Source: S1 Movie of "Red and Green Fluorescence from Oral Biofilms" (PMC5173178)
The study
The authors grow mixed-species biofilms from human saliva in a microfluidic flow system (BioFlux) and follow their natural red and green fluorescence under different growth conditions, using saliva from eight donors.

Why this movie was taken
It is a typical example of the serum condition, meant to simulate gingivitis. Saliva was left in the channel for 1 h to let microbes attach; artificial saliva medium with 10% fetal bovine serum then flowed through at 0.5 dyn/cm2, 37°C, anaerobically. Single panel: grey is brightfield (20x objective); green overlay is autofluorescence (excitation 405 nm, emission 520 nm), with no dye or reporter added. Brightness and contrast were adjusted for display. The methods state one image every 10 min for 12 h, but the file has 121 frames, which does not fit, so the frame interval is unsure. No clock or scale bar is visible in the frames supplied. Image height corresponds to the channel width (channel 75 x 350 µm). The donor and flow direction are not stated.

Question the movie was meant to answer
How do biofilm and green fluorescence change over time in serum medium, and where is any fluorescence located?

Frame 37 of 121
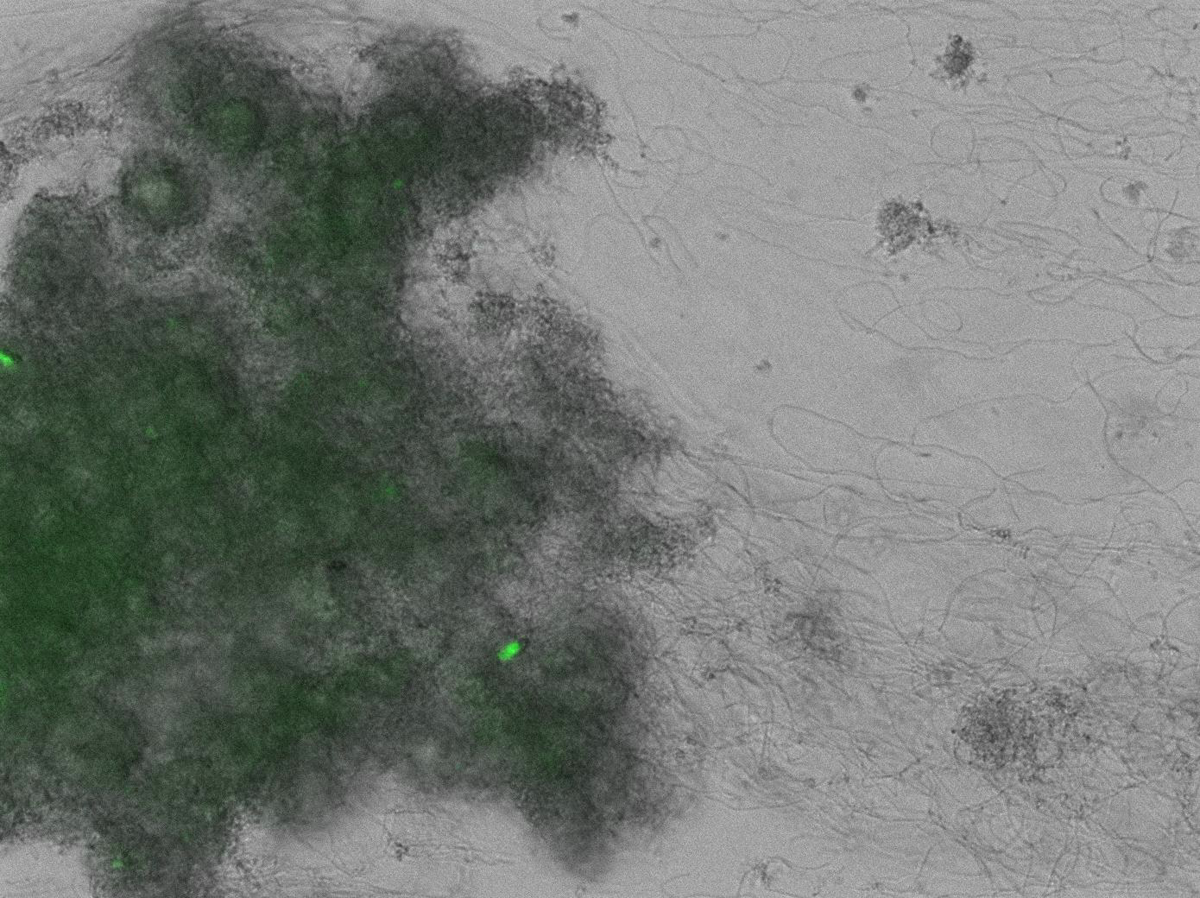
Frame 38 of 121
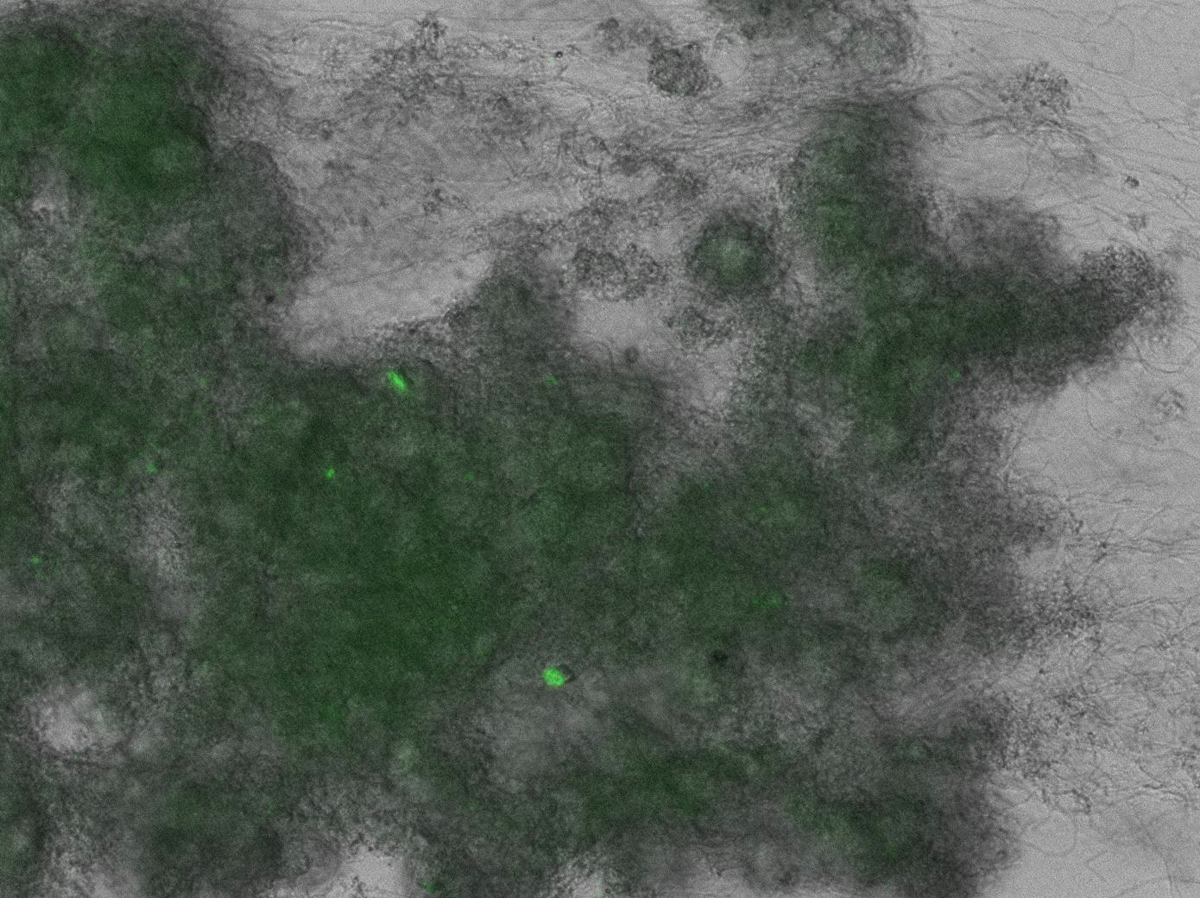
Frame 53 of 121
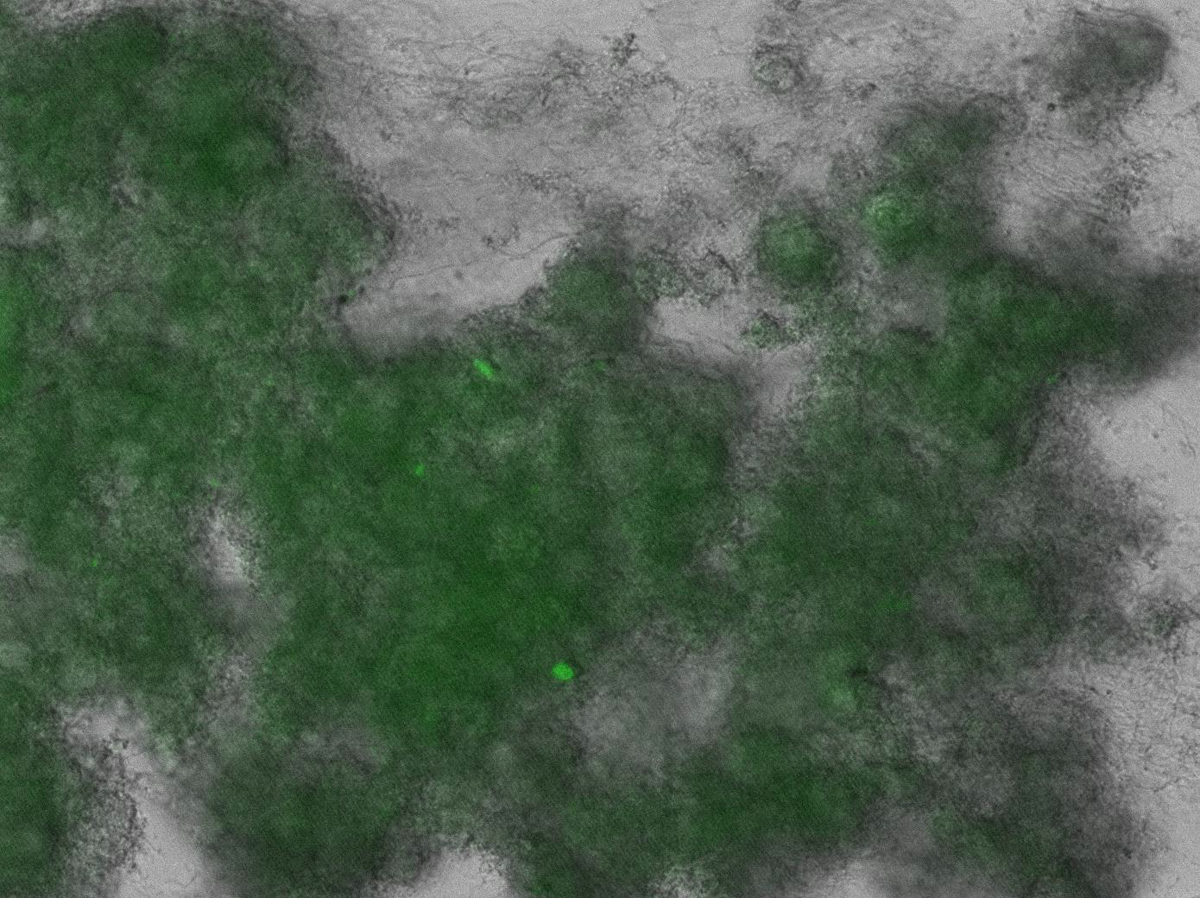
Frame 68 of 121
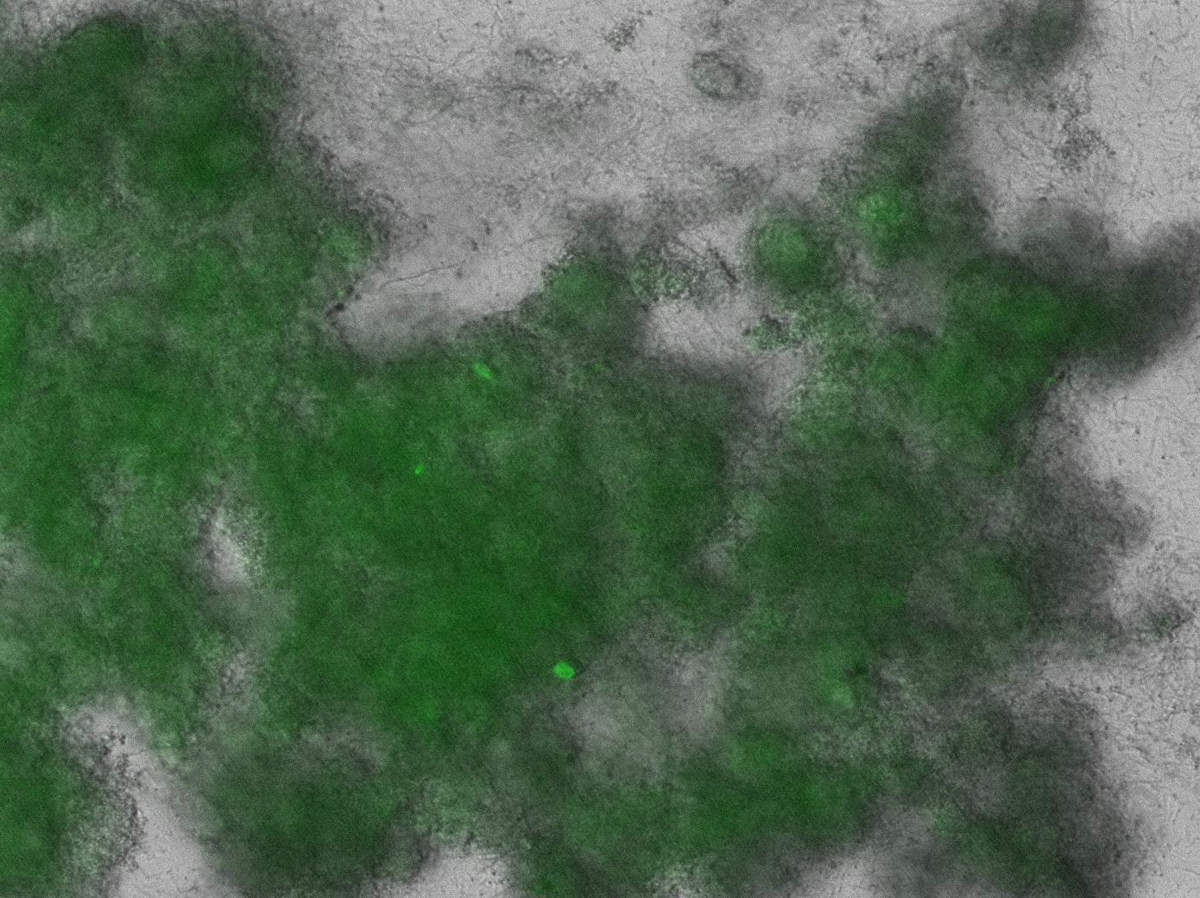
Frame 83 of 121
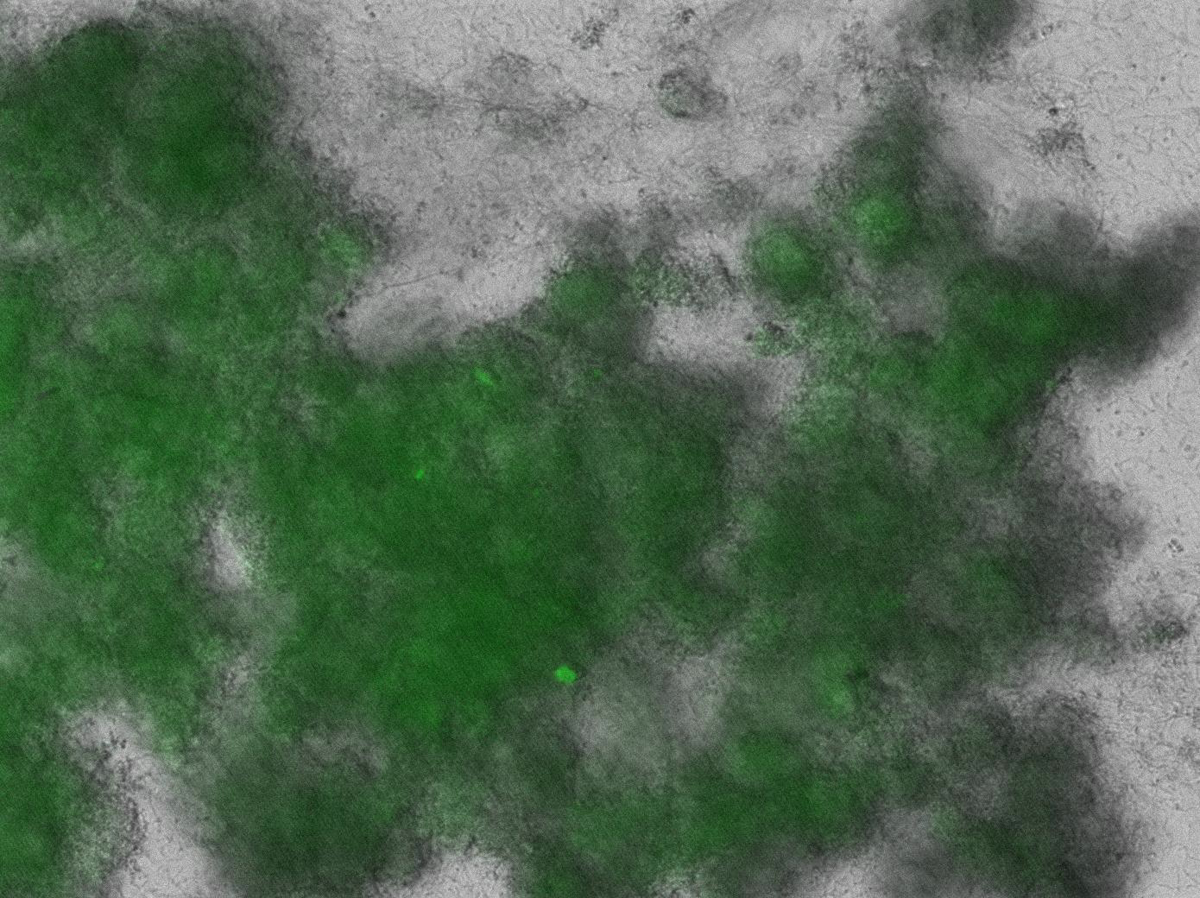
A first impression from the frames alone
Diffuse green haze rises after a delay in a nearly motionless mass, then levels off. Seen and noted: the haze is about level for some ten frames after jamming, roughly doubles to about frame 70, then plateaus, while embedded landmarks barely move. Arrival of new mass cannot easily explain this. Inference: the jam itself may change local chemistry (nutrient depletion, acid, redox or cell death) and raise flavin-like fluorescence. Growth in depth and display adjustment remain alternatives. The summary reports that red in the same field peaks near frame 55 and then falls, so the two fluorophores seem to follow different courses.

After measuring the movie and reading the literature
Green glow rises most where red flared
In one stalled clump of mouth bacteria the natural green glow rose over several hours, partly through brightness drift and thickening, and the rest was largest where a red glow had flared and then faded.

The limits come first. This is one raft in one field, with display-adjusted images. The only other raft that stalls and stays (S5, aerobic sucrose) loses green, to 0.67 of its starting level, and the change there runs against red. No cause could be tested.

The first reader saw a delay, a doubling and a plateau in green after the raft jammed, and suspected that the jam changed local chemistry. The observation holds: core green is 28-31 units to frame 49, 51 by frame 61, then mostly near 50 with late upward drift. The core is nearly still and green is not saturated.

The size is inflated. Flicker is shared by all regions and fits a lamp change on a hidden pedestal. Thin areas brighten too. Correction cuts the whole-raft rise to about 1.4-fold, with uncertainty from the pedestal. The mass also darkens in brightfield, but the early green-brightfield curve predicts only 2.2 of 7.3 corrected units overall and 3.9 of 15.5 in the reddest pixels.

The remainder is patchy. The red movie of the same field flares near frames 50-57 and later falls in 74 of 74 blocks, by more than half in 61. Among pixels matched for starting green and for brightfield before and after, the redder ones end greener in 40 of 40 cells, by 12.6 units on average. By block, 30 of 37 high-red and 16 of 37 low-red exceed 1.3-fold after correction, so the pattern is graded and overlapping. It beats a spatial shift null (0.74 against 0.17 at most). Green and red were already co-located before the rise, which favours shared patches over a causal link from red to green. The lag between them is not secure.

My reading is local growth or maturation of patches holding both fluorophores, red transient and green lasting. That is inference. Jam-wide chemistry is weakened, not excluded, because low-red raft also rises somewhat and S5 differs in medium and oxygen. Conversion of the red fluorophore is open. Spill-over is unlikely, since green stays as red falls.

The source shows this field at 6 and 12 h, reports co-location, and plots late green rises on flat biomass. It does not describe the red flare or per-patch kinetics. Red loss with age is known for Prevotella intermedia; stress-raised green is known in E. coli. The new part is small and needs raw stacks, spectra, more serum fields and a flow stop without a jam.

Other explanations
1. Jam-induced chemistry throughout the mass, 15%. For: timing; many low-red blocks rise too (median 1.25x corrected). Against: patchiness; S5 loses green after stalling, though medium, oxygen and perhaps inoculum differ. Flow was not measured.
2. Lamp, pedestal or display drift alone, 12%. For: shared flicker, step near f57-63, thin areas rise, Fig 5C background looks lighter at 12 h. Against: compact specks do not rise (671,561: 108 to 89; 472,419: 58 to 53, f45 to f80; bleaching possible; two dim ones, 370,596 and 715,430, do rise slightly); a uniform gain cannot split pixels of equal starting green, 40 of 40.
3. Conversion or photoproduct of the red fluorophore, 12%. For: place, persistence of green as red falls. Against: no unlit control; authors saw no photobleaching; S5 loses both colours.
4. Spill-over of red into green, under 3%: red more than halves in 61 of 74 blocks while green stays up.
5. Focus or loss of an overlying absorber, about 8%: single plane, not testable.

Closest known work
Nearest: PMC5173178 (opened, the source): same field; co-location and late green rise on flat biomass already shown. Left as new: red flare and fall within one still raft, and the larger lasting green rise in those patches.
PMC4956196 (opened, passages): P. intermedia red fluorescence falls with culture age (24-96 h) and varies with pH; suspensions, no green time course found in the passages.
PMC6092379 (opened, passages): stress raises flavin-like green autofluorescence in E. coli and other cells; not an oral raft.
PMC9231254 (opened, passages): green flavin autofluorescence to follow a Cupriavidus process.
PMC10137314 (abstract only): oral bacterial porphyrins depend on medium.

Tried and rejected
Saturation of green: rejected; red is partly clipped (up to 3% of pixels at 250 or more), so red peak size is a lower bound there. New mass moving in: rejected for the core after about f45. Pure thickness: covers 3.9 of 15.5 units. Pure uniform gain: fails the matched-pixel test. My earlier claim that low-red raft stays nearly flat: withdrawn, it depends on the pedestal (0.93-1.26x) and 16 of 37 low-red blocks exceed 1.3x. Fixed lag of green after red: dropped, the common step falls at the same frames. S5 as lamp monitor: flicker hardly shared (0.22). Thin areas may hold real haze, so the correction may be too strong.

